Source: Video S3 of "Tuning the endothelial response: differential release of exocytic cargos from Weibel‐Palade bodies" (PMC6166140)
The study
The authors stimulate human umbilical vein endothelial cells (HUVECs) with different agonists and test whether an actomyosin ring affects release of stored cargo from Weibel-Palade bodies, including von Willebrand factor and the leukocyte receptor P-selectin.

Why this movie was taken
It belongs to the rolling assay. A HUVEC monolayer in a flow chamber at 37°C is perfused with THP-1 leukocytes in salt solution (wall shear stress given as 0.07 Pa). The assay compares HUVECs in buffer alone with HUVECs given histamine/adrenalin/IBMX, with or without the actin drug cytochalasin E (0.25 µmol/L). The caption says untreated cells, but it repeats that of Video S1, so this may instead be the stimulated plus cytochalasin E condition; treatment is uncertain. Single greyscale transmitted-light view, no fluorescent marker. Counts were made per 1-min movie; frame interval and scale are not given. Only about one frame in three is distinct.

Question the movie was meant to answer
How do THP-1 cells behave as they flow over the monolayer, and do any pause on it, and how often?

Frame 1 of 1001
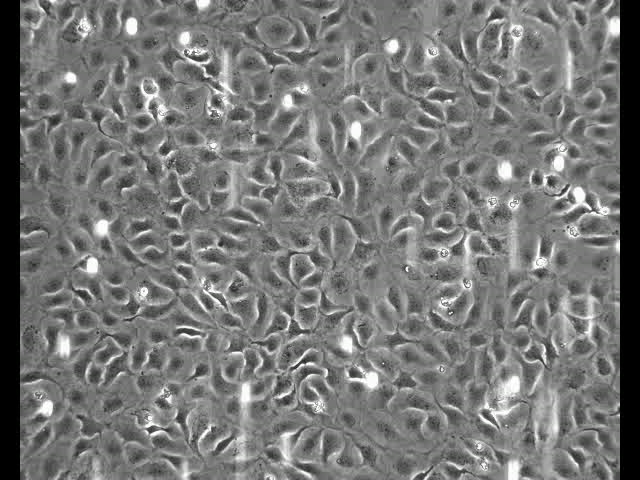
The endothelial cells form a confluent monolayer, the surface that blood cells meet in a vessel, and THP-1 monocytic leukocytes are being carried across it. HUVECs store von Willebrand factor and P-selectin in Weibel-Palade bodies. When histamine or adrenalin raises calcium or cAMP, these fuse with the plasma membrane and P-selectin reaches the surface. In other work, its fast, short-lived bonds with PSGL-1 on leukocytes slow passing cells into rolling, so the THP-1 cells act as a readout of surface P-selectin. Cytochalasin E tests whether actin, proposed to form a ring that squeezes cargo out, matters for this step; which treatment these HUVECs had is uncertain.

The HUVECs are closely packed polygons with phase-bright borders and no preferred orientation along the flow, so they have probably had little time to align to shear. Some THP-1 cells are compact, bright ovals, consistent with slow travel near the endothelium, while others are smeared into parallel streaks, as expected for cells moving far during one exposure. The streaks give the flow axis but not its direction. Small, granular, ringed bodies on the monolayer are probably rounded or dying cells or attached leukocytes. One frame cannot show whether any compact cell is rolling or paused; that requires following its position.

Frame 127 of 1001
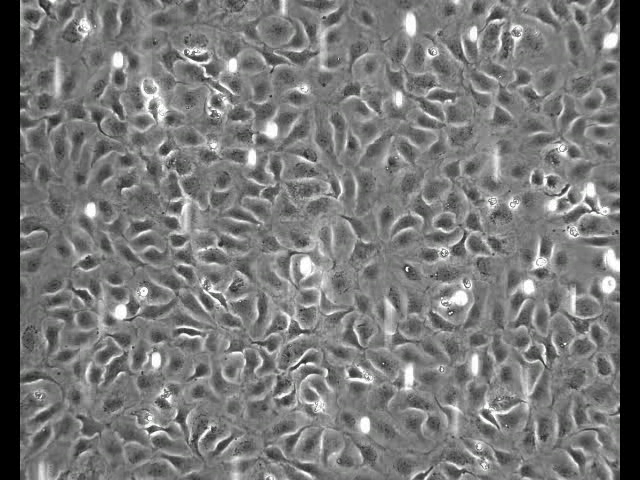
The endothelium briefly catches a few THP-1 cells, although nearly all are carried past. Four compact leukocytes slow abruptly from free motion to about a fifth of their pace or less, creep for a cell width or less, then leave along the same path at near their old speed. These slowdowns run near frames 35–47, 45–53, 73–81 and 115–121, about 0.4–0.7 s each if the movie lasts one minute, while neighbours sweep past, so the flow itself has not faltered. Such stop-and-go fits short tethers, probably P-selectin–PSGL-1; in a living venule a neutrophil tether lasted about 0.4 s (PMC4474963). Nothing here marks the molecule, and weak contact with the uneven surface could also slow a cell.

Two of the pauses come just downstream of small attached bodies, which might hold sticky debris or bring passing cells down onto the HUVECs. Those bodies keep their places throughout and should not be counted as new captures.

Compact ovals and long, faint streaks appear together, as expected in laminar flow, where cells close to the endothelium travel more slowly than those higher up. The HUVECs stay confluent, which does not settle their treatment.

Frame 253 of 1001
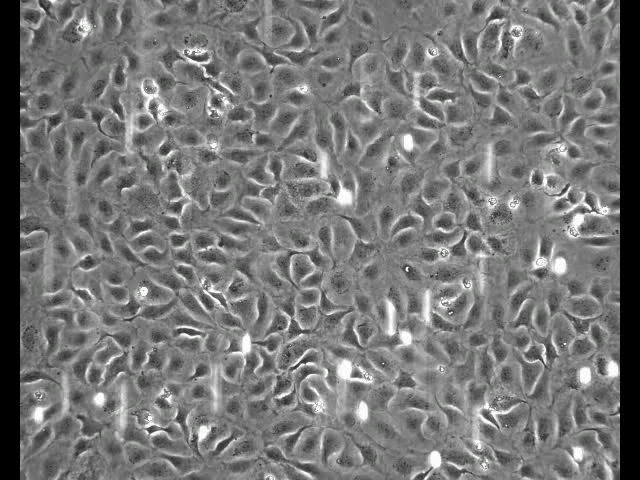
The THP-1 cells are now carried through without being held: none of the leukocytes that can be followed in this interval makes a clear stop like the four before it. At the stated shear, a free cell close to the wall should travel a few hundred micrometres per second, so rapid turnover like this fits little adhesion. Pauses shorter than about a quarter of a second could still escape notice.

Near the centre of the monolayer, compact cells lie about a cell length apart late in the interval and now, which could suggest one rolling leukocyte. They are different cells: each crosses that spot at the ordinary pace, and the site is empty between them. Leukocytes repeatedly use the same path because laminar flow keeps them on it.

Fewer compact cells cross late in the interval than at its start, so fewer chances for contact could explain part of the lull. Leukocytes do not accumulate, and the HUVEC monolayer stays intact. Neither identifies the treatment.

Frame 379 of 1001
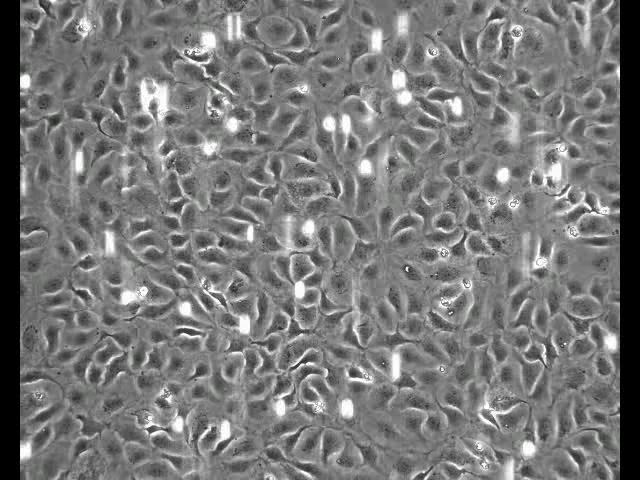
A THP-1 cell is rolling slowly over the endothelium near the middle of the monolayer as this interval ends. It arrives at free speed, then from about frame 365 creeps forward at roughly a quarter of that pace, near 50 µm/s if a cell is 15 µm wide and the movie lasts one minute, while faster leukocytes pass alongside. It has been slowed for about a second and is still in place now. Forward creep along its own path fits bonds that break upstream and form anew downstream, probably P-selectin–PSGL-1, better than free motion. Very close sliding over the uneven HUVEC surface is less likely, because the cell was faster just before.

The earlier central site holds nothing: the compact cells seen there cross it at the ordinary pace.

The perfusate also delivers more leukocytes, nearly twice as many compact cells now as at the start of the interval, without broad accumulation. That points to uneven suspension in the inflow rather than a stickier monolayer. More cells passing means more chances for a pause, so pauses should be judged against the number passing. The HUVECs keep their borders, and the treatment remains undetermined.

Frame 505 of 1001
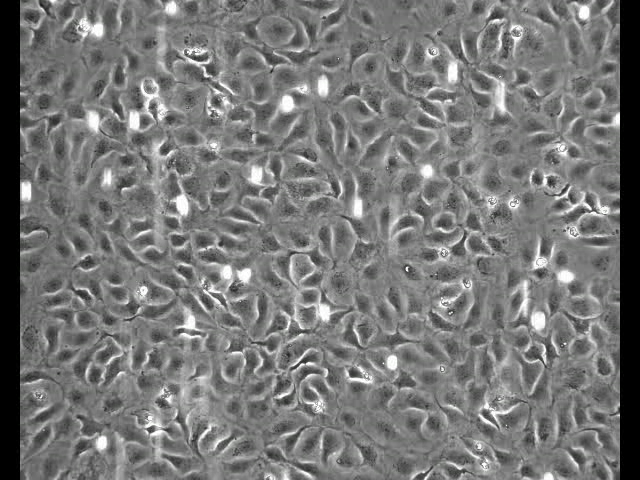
The rolling THP-1 cell makes a second halt before the endothelium lets it go. Over frames 381–385 it speeds up for a moment, moves about two cell widths downstream and slows again, nearly stopping until about frame 391; then it leaves at close to its earlier pace. In all it was held back for about 1.5 s, if the movie lasts one minute. A short jump between two holds is what one set of bonds failing and another forming would give, so this is the best case for rolling so far, though the molecule cannot be seen.

The other leukocytes keep streaming past, and none of those followed makes another clear stop. Compact cells that lie near one another in successive views are replacements, often offset across the flow.

Leukocyte numbers stay fairly high through most of the interval and are slightly lower now. This rise and fall without accumulation supports uneven delivery in the perfusate. Leukocytes also pass over the attached ringed bodies, which reappear unchanged once the overlying cells leave. The HUVECs remain confluent, and one rolling cell does not identify the treatment.

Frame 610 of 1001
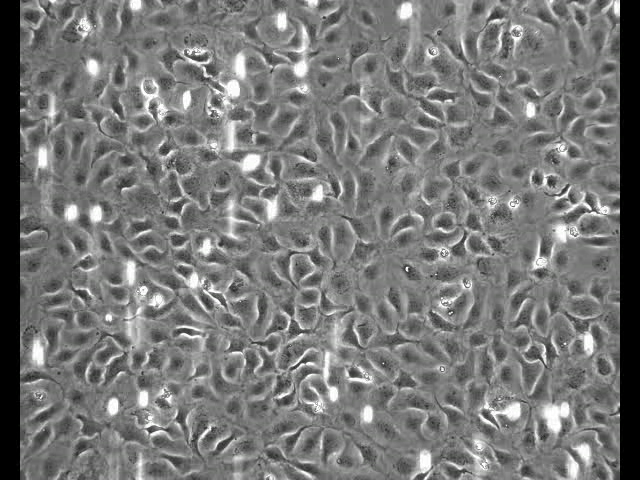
The endothelium captures a THP-1 cell, and its landing is visible. In the left half of the monolayer, a compact leukocyte comes in at ordinary free speed and within about 0.2 s, at frames 557–559, stops beside one of the small attached ringed bodies. It is still there now, about 3 s later if the movie lasts one minute, and has shifted by far less than a tenth of a cell width. It also becomes sharper, with internal detail, as expected once a cell is still.

This is firm arrest rather than rolling. P-selectin bonds alone usually break and re-form, so a strong local patch, an integrin or sticky debris from the neighbouring body may have helped; the frames cannot tell. The ringed body lies beside its path, not squarely across it, so the cell was not simply blocked, though it may have grazed the body. Another leukocyte passes directly over the captured cell moments later and travels on, so it does not catch the next one.

Near another attached body, a touching pair slows briefly around frames 527–533, a weaker case. Traffic is at its densest, so capture remains rare. The HUVECs stay confluent.

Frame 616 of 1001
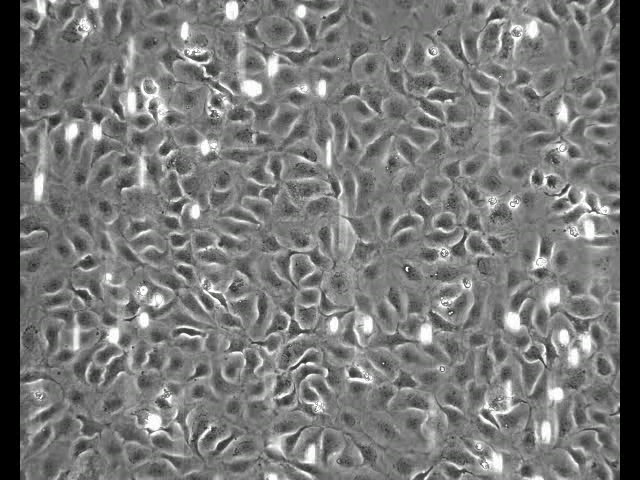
The THP-1 cells are mostly being carried freely over the endothelium, and closer sampling now lets single cells be followed. Most of the trackable compact leukocytes advance in the same direction by near-equal steps with no stop, including two neighbours that stay abreast, while fainter streaks mark faster cells. Their speeds differ about twofold, as expected for cells at different heights in the shear gradient. Assuming a THP-1 cell is about 15 µm wide and the movie lasts one minute, most cover several diameters in roughly 0.4 s, or a few hundred micrometres per second. That matches free near-wall motion and is far above typical P-selectin rolling.

The captured leukocyte beside the ringed body does not move at all, even as free cells travel past. Its immobility among moving neighbours shows that attachment, and not a local pocket of slow fluid, holds it. One small bright body moves at about half the usual pace, but is probably a fragment close to the wall. No new capture is visible here.

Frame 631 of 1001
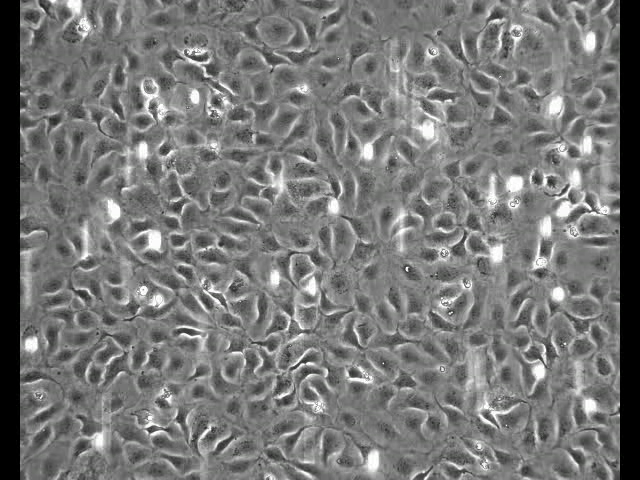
Apart from the captured leukocyte beside the ringed body, which stays where it landed, the THP-1 cells keep moving freely across the endothelium, and the longer tracks show no stops. Every moving compact leukocyte I can follow keeps its own pace. One passes beside the captured cell and another crosses directly over it; both travel on, so the captured cell does not recruit those brought right up to it.

One leukocyte catches up with a neighbour, draws level and passes it, both at steady speeds. Probably the faster cell travels slightly higher in the shear gradient; P-selectin bonds would instead give irregular, stop-start motion. With my earlier size and timing assumptions, a typical cell travels about 240 µm/s. The slowest cell followed moves about half as fast, but evenly, so it is probably sliding very close to the wall rather than rolling.

Tethers much shorter than about 0.2 s could still escape notice. The HUVECs stay confluent, and the lack of new capture in this one second cannot identify their treatment.

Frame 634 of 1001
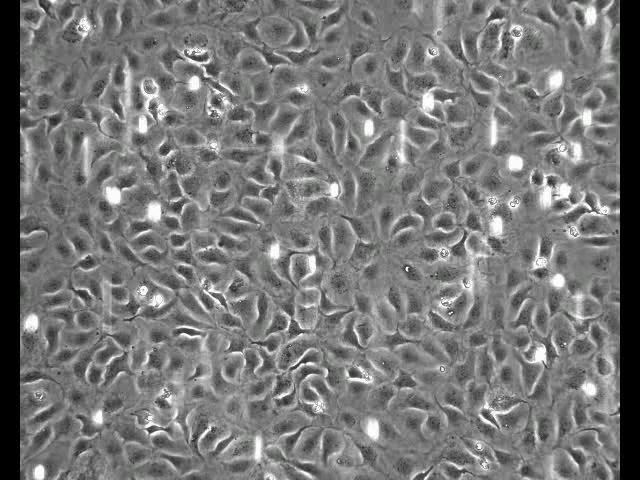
The THP-1 cells keep streaming over the endothelium, and none of the moving compact ones that stay in view stops during this single imaging step; only the leukocyte captured beside the ringed body stays in place. The others advance along the flow axis in the same direction, with almost no sideways shift. Their speeds vary about 2.5-fold, and several cells, not just the lone slow one I singled out earlier, travel at roughly half the common pace. On the right, one faster leukocyte gains on a slower neighbour.

This fits a shear gradient in which slower cells run closer to the HUVECs. Brief P-selectin–PSGL-1 tethers could also slow a cell, but one step cannot separate steady sliding from a very short catch, and rolling is usually far slower than even these cells, on my earlier assumptions.

A leukocyte streak over one of the attached ringed bodies has cleared and left the body in place, so this contact, if there was one, did not hold it. The monolayer is unchanged.

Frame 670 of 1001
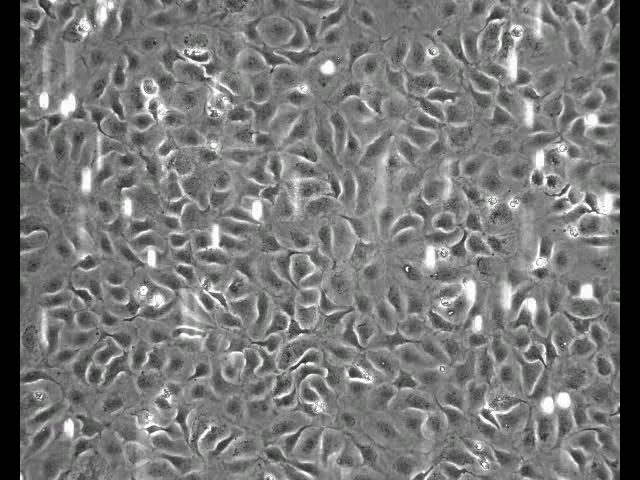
Another THP-1 cell is slowed and rolls over the endothelium in this interval. Near the middle of the monolayer a compact leukocyte brakes within a few frames around frame 639 and creeps downstream for more than a second, covering about two to three cell widths, before it gradually speeds up and leaves by frame 665. Its creep, about 30–40 µm/s on my earlier assumptions, is several times slower than its approach, while other cells overtake it. It slows over almost the same few micrometres of HUVEC surface as the rolling cell of frames 365–381. Two catches at one site suggest a lasting local patch, perhaps rich in P-selectin or raised into the flow; chance alone is possible but less likely.

The leukocyte captured earlier beside the ringed body has not moved. Elsewhere cells run free: near one edge, two neighbours travel almost abreast at steady pace, about 200 µm/s, and a third passes them at roughly twice their speed. Steady but different speeds side by side fit different heights in the shear gradient, whereas tethered cells stall individually. The HUVECs remain confluent, which leaves the treatment unresolved.

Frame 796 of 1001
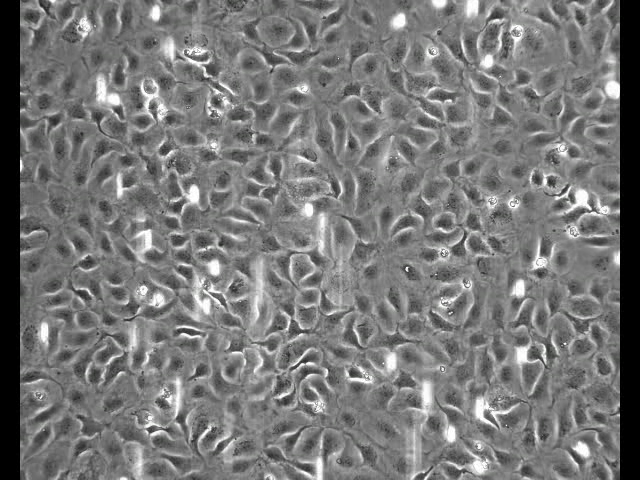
The endothelium briefly stops one THP-1 cell while the perfusate brings others across in groups. The leukocyte passes over an attached ringed body near the edge of the imaged field, slows just downstream and almost halts around frames 787–791, for about 0.3 s if the movie lasts one minute, then moves off at once. A leukocyte paused at nearly the same spot around frames 115–121. Together with the central site that slowed two cells, this suggests that catching is concentrated at a few lasting places, perhaps P-selectin-rich or simply raised, or that the attached body brings cells down onto the HUVECs behind it. A second cell nearby slows less clearly around frames 757–761.

Other groups, including a crowd of about eight leukocytes over one patch early in the interval and a short row of three or four, pass without leaving cells behind. These are probably loose clumps or uneven suspension.

The leukocyte captured at frame 559 remains beside its ringed body, and the HUVECs remain confluent. Captures are rare, but they do occur, while the treatment remains unresolved.

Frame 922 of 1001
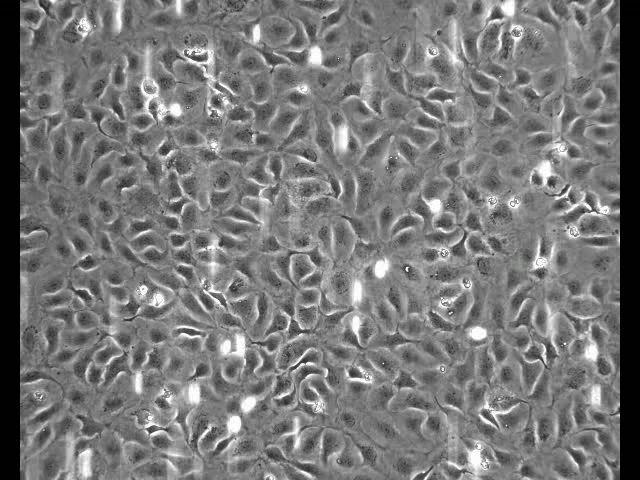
The endothelium holds one more THP-1 cell for a moment while the supply of cells thins. Toward one corner of the monolayer, a compact leukocyte slows and nearly stops around frames 899–909, about 0.6 s if the movie lasts one minute, over the edge of an endothelial cell. Its outline becomes round and sharp while it is held, then it regains speed and leaves. This clear, isolated halt, with no attached body at the spot, fits a short tether, probably P-selectin–PSGL-1, though a raised cell border could also have checked it.

The leukocyte captured earlier beside the ringed body is still in place. Others come through in touching groups, over the left side of the monolayer, as a tight trio and now as a few close pairs, and each group is gone by the next view, so these look like loose clumps or uneven suspension. About a quarter fewer compact cells cross during the second half of the interval than early in it. No further cells have built up on the monolayer.

The attached bodies and HUVEC borders are unchanged. A few brief tethers alone cannot separate unstimulated HUVECs from drug-treated ones.

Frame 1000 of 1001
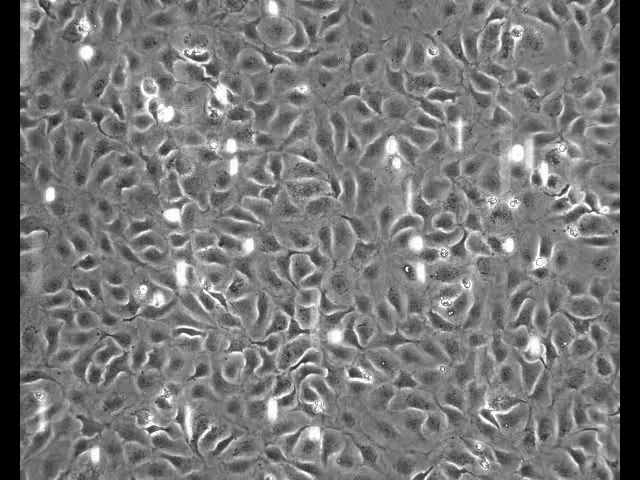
The endothelium ends the movie still holding the THP-1 cell it captured at frame 559. That leukocyte has stayed for about 440 frames, near 26 s if the movie lasts one minute, and has crept downstream by only about a fifth of a cell width, so it is firmly attached. Another compact leukocyte slows sharply in the last few frames, from free speed to a near halt at about frames 997–1001, but the movie stops too soon to show whether it is a tether.

About twenty or more compact leukocytes still cross in most views, so the thinning at frame 922 was a dip in supply, not a continuing decline. Those overlapping attached bodies in the lower left move on; they are a touching pair and a follower passing over, not a hold.

Throughout, most leukocytes flow freely, while a few pause for under about two seconds and one arrests. Some adhesive sites are therefore present on these HUVECs. Basal P-selectin, P-selectin released by stimulation, or other attachments could provide them, so this view cannot say whether the cells were unstimulated or stimulated with cytochalasin E.

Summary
HUVECs can display P-selectin when stimulated Weibel-Palade bodies fuse with the plasma membrane; in other work, its short-lived bonds with PSGL-1 slow passing leukocytes. In this type of assay, the extra THP-1 adhesion after histamine to HUVECs lacking the receptor kinase GRK2 was P-selectin-dependent (PMC4238739). Here a confluent monolayer was perfused with THP-1 cells for about one minute (assumed; 1001 frames). Almost all leukocytes were carried past at steady speeds, mostly about 150–350 µm/s if a cell is 15 µm wide, as free cells near the wall would be. Traffic rose and fell, with no broad accumulation.

A few leukocytes did pause. Four nearly stopped within the first 121 frames. One crept and halted twice over frames 365–391, one crept over 639–663, and two more almost stopped around 787–791 and 899–909. One leukocyte landed at frames 557–559 beside an attached ringed body and stayed to the end. The HUVECs stayed confluent without visible gaps.

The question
Answered for pauses that can be tracked. THP-1 cells mostly stream past; eight clear pauses or short rolls lasted about 0.3–1.6 s, and one leukocyte arrested for at least 26 s, on a one-minute assumption. Two weaker slowdowns, around frames 527–533 and 757–761, and one leukocyte braking as the movie ends are not counted. With several hundred leukocytes crossing, roughly two in a hundred paused. This is a minimum, because shorter tethers and cells lost in crowds are missed.

The treatment remains unresolved. The same search finds two pausing cells in the movie captioned untreated, with somewhat less traffic. In the stimulated one it finds two clear pausing cells and one attached cell that creeps slowly before leaving. This movie therefore has no fewer pauses than either, but one field per condition cannot rank them or show what cytochalasin E does.

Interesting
Pauses recur at particular places: two leukocytes slowed over the same central site about 270 frames apart, and two just downstream of the same attached body about 670 frames apart. Patchy P-selectin, a raised HUVEC surface or flow disturbed by the body could explain this. I am fairly sure of the repeats, unsure of their cause. Staining surface P-selectin in the same field afterwards, and repeating with P-selectin-blocking antibody, would test it.

One leukocyte went from free flow to complete arrest within about 0.2 s, close to an attached, possibly dying cell, and another passed over it without being caught. Sticky debris or an integrin might have held it, so this arrest may not need P-selectin. I am confident of the landing and of the hold. A dead-cell stain and integrin blockade would separate these.

Neighbouring leukocytes differ about twofold in speed, and faster ones overtake slower ones at a steady pace. Height in the shear gradient probably explains this, since tethered cells stop and start instead. I am confident of the difference, less so of its cause. High-speed imaging with height measurement, with and without PSGL-1 blockade, would separate these.

